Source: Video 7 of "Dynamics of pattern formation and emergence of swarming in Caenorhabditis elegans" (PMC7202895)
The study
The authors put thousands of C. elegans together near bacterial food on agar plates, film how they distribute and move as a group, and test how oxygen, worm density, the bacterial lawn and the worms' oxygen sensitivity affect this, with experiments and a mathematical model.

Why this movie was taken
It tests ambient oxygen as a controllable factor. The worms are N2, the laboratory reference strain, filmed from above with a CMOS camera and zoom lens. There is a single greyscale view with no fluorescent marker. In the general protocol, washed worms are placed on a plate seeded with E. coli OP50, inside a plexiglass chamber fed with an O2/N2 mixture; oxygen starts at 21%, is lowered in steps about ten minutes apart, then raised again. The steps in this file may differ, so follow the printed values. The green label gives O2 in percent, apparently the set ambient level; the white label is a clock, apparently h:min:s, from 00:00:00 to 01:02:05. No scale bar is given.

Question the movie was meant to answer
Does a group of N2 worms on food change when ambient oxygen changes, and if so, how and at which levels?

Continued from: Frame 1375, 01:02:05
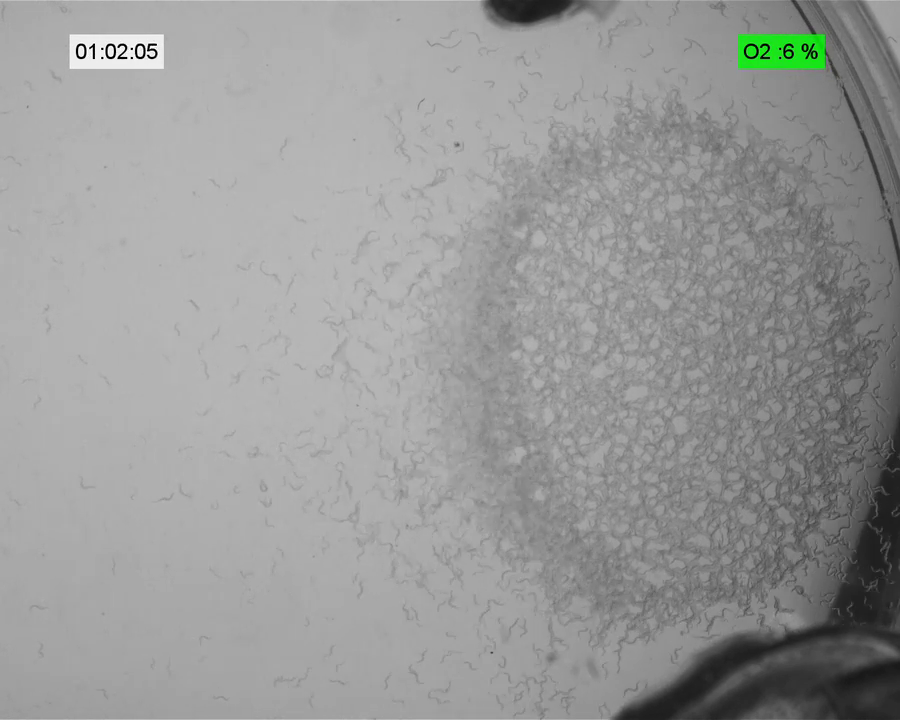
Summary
Worms, bacteria and oxygen form a feedback: food retains worms, while crowd respiration probably lowers local oxygen, which alters worm movement. At 21% the N2 worms formed a dense belt around a sparse interior (00:00:00); its broad flank crept inward, consistent with grazing, and its worms were restless while the strands and far clumps stayed nearly still. After the drop to 10% (label 00:13:09), the flank loosened within about a minute and its restless zone widened inward (00:17:37). At 6% (00:23:09) this zone swept across the ring, leaving a nearly even disc (00:27:00 to 00:33). At 3% (00:33:06) the whole disc became restless by about 00:36 and covered about a tenth to a seventh more agar by 00:40:00. At 1% (00:43:06) cohesion failed, and worms spread into a thin sheet (00:47:51 to about 00:51). After the return to 6% (00:53:09), worms almost stopped within about two minutes, then a dense, moving rim formed around a still mesh (01:02:05). The sensor is not tested here; in other work, escape from about 1% oxygen needs neither BAG nor URX neurons (PMC9249223).

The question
Mostly answered. The N2 group changed after each step: compact belt at 21% (00:00:00), wider, porous band at 10% (00:17:37), filling disc at 6% (00:27:00), restless, slightly larger disc at 3% (00:40:00), and dispersal at 1% (00:47:51). Oxygen's effect on movement is clearest: movement rose within about one to two minutes of the drops to 10%, 6% and 3%, and fell across the whole sheet within two minutes of the rise to 6%. The dispersal at 1% reversed only partly, since the final oval still covered about a third more agar than the 3% disc. Filling of the ring is less certain, because inward drift already occurred at 21%. An N2 film without oxygen steps (Video 1) keeps a packed swarm for hours, but on another lawn. Exact thresholds remain unresolved: there is one plate, descending steps, and no return to 21%.

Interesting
1. N2 worms, usually solitary feeders in other work, group tightly at 21%. High density may lower local oxygen enough to overcome NPR-1's dampening; a probe in a swarm in the same study (Video 3) read about 0.2% under 20% ambient oxygen. The grouping is clear; the cause is a guess. Test: vary worm number with microsensors in place, and compare *npr-1* and *gcy-35* mutants.

2. At the same ambient oxygen, dense and thin parts behaved differently: at 10% and first 6% the thick flank was restless beside quieter strands, and at the second 6% a thin sheet was still beside a moving rim. This fits local depletion better than oxygen history alone, but food loss could contribute. Test: map oxygen with a sensor film while reaching 6% from above and below at matched densities.

3. About two fifths of the regrouped patch lies outside the 3% disc, mostly toward the dish wall, while the old broad flank's area stays sparse. Food may extend there, worms may have carried bacteria outward (labelled bacteria concentrate within aggregates in Video 2), or worms may settle at 6% without food. The displacement is clear; its cause is not. Test: use fluorescent OP50 to map food, with a constant-oxygen control.

